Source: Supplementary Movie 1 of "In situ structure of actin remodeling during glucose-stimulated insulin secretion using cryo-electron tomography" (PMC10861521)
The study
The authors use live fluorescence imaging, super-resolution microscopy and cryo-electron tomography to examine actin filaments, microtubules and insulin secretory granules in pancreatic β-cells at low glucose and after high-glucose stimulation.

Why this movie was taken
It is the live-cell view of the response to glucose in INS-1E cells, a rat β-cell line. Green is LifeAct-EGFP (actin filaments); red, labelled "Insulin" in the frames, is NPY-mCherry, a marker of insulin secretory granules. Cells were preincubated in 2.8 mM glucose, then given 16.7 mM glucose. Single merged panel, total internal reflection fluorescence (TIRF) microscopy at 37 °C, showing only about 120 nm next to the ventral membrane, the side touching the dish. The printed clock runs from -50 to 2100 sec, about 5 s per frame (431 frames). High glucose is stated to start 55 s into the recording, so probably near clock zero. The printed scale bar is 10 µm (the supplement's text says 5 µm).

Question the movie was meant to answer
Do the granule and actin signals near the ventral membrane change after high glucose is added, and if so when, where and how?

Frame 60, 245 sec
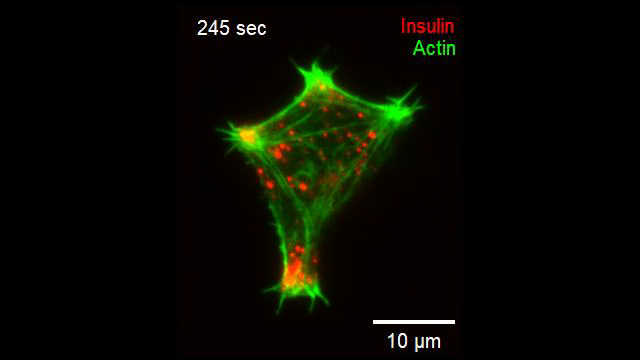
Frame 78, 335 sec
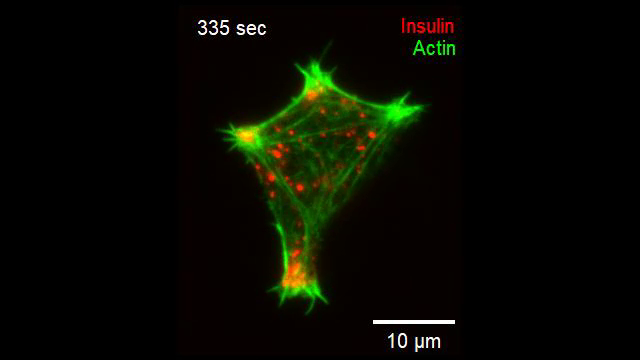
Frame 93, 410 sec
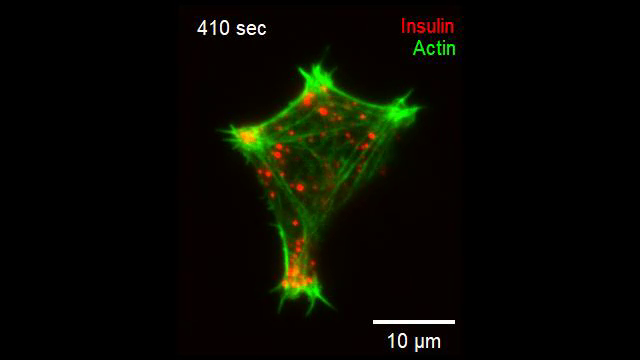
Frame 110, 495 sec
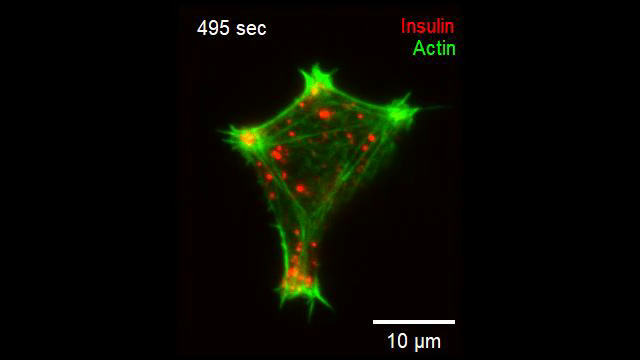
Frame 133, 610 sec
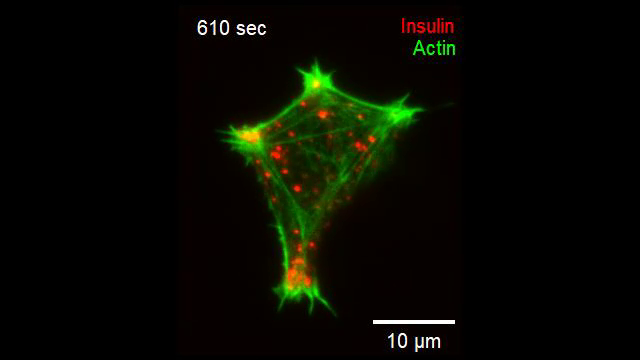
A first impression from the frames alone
Two successive granule files seem to lie on one curved path linking two long-lived granule sites. Seen: at 380 s (frame 87) a short curved row of puncta leads from the upper right interior toward the brightest granule near the granule-poor corner. At 440 s (frame 99) the longer file starts at the new spot inside the upper corner, and its far end overlaps the place where the 380 s row began. The notes treat the 415-455 s file as a single event and do not mention the earlier row. The two together suggest one path about 7-8 µm long, used twice within about a minute, with no obvious LifeAct bundle under it. Inference: a submembrane microtubule may connect two storage sites, so the upper spot could have been supplied from this direction as well as from the upper corner.

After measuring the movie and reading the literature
Parked granules line up; no shared track shown
Two rows of insulin granules that looked like one track used twice are mostly the same parked granules, and the few spots that did seem to move came in from the sides instead of travelling along the row.

What could not be tested comes first: this movie has no microtubule label, no drug, and one frame per 5 s, so a hidden microtubule can be neither shown nor excluded. All counts below come from one place in one cell.

The reader saw two rows of insulin granules, at about 380 s and 440 s, on one curve, and proposed a path used twice that might have supplied the new bright spot inside the upper corner.

Both rows are visible, the cell does not drift, and no LifeAct bundle follows the curve. But they are not two events. Of the granules involved, one lower punctum and the bright granule are detected in 111 of 111 frames from 50 to 160, and the hook punctum in 107. The rows overlap because they share these. Nor is the curve special: equally good five-puncta chains are as numerous in about a quarter of random arrangements, for both rows.

Something does move. A test for directed tracks along the curve came out against a purely static reading: p=0.01 for frames 91-107 and 0.05 for frames 78-92. Background-subtracted images show what the spots do in two dimensions. In frames 83-88 a spot appears about 15 px on one side of the curve, crosses it at 370-375 s, and leaves on the other side, brightening the 380 s row as it passes. In frames 90-95 another spot slides in from the right, starting 8 px off the curve, and stops as the tail punctum of the 440 s row. Joining these positions into single granules is inferred. Both of the two spots that could be followed therefore enter or cross the curve sideways.

The upper spot brightened nearly fourfold in one 5 s step, before the faint thread could be measured, as a lobe of the upper-corner cluster vanished. The corner is the likely source, though its signal is noisy and partly saturated. A late merger of the tail punctum with the spot remains possible. The thread itself is of ordinary contrast: such threads average 2.75 per 30 s block.

My earlier measure of zero shift along the kymograph proved too insensitive and is not relied on; a better detector finds injected bright movers but would miss faint or faster ones.

Movie 2 is too crowded to help. The paper plots only total granule intensity for these movies, and its cryo-ET figures give distances, not motion. The nearest paper opened, PMC4195697, already describes stationary and microtubule-directed granules in INS-1 cells. Nothing new is established here.

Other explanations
1. Submembrane microtubule linking the two sites (about 0.14). Not testable here: no microtubule label, no nocodazole, 5 s frames. For: significant directional score at 91-107; possible tail-to-spot merger; directed microtubule motion in INS-1 TIRF. Against: the two followed spots leave or enter the curve sideways; the bright granule changes little (about 8,200-10,250, with one dip to 6,518 at 450 s); an injected mover of amplitude 60 or more is recovered in 10-11 of 11 frames, one of 40 in 7 and one of 20 in 3, so faint or faster movers could be missed.
2. NPY-positive tubule from the upper spot that retracts (about 0.07). For: near-continuous thread in frames 97-101 and an elongated spot in 103-105. Against: thread about one blur width, ordinary contrast.
3. Compression or green bleed-through alone (about 0.03). Block patterns are present, but puncta persist for minutes.

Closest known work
PMC4195697 (opened by passages), the nearest: INS-1 TIRF; granules stationary, diffusive-like or directed; directed microtubule-based motion rises with glucose, about 1.16 µm/s. Same: cell type, zone, stimulus. Differs: about 52 ms frames and microtubule drugs. Left as new: nothing established.
PMC9305484 (opened by passages): review; submembrane microtubules carry granules both ways and are destabilised by glucose. Same mechanism as the reader proposed; not this event.
PMC9478610 (opened by passages): review; clustered, immobile pre-exocytotic granules; 6-8 images per second advised for tracking. Supports the parked reading.
PMC12582565 and PMC7748794 (abstracts only): β-cell microtubule organisation.

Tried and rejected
- Frame-to-frame shift of the kymograph: too insensitive, dropped as evidence.
- Running-median detector with injected movers: sensitive to bright movers only.
- Frame-shuffle track test: p=0.01 and 0.05, against my reading; prompted the 2D check.
- Randomised puncta chains: alignment ordinary.
- Thread test against other pairs and times: ordinary.
- LifeAct along the curve: no bundle; controls positive.
- Intensity exchange: favours the corner, but noisy.
- Random placements of the fitted curve: circular.
- Movie 2: too crowded.

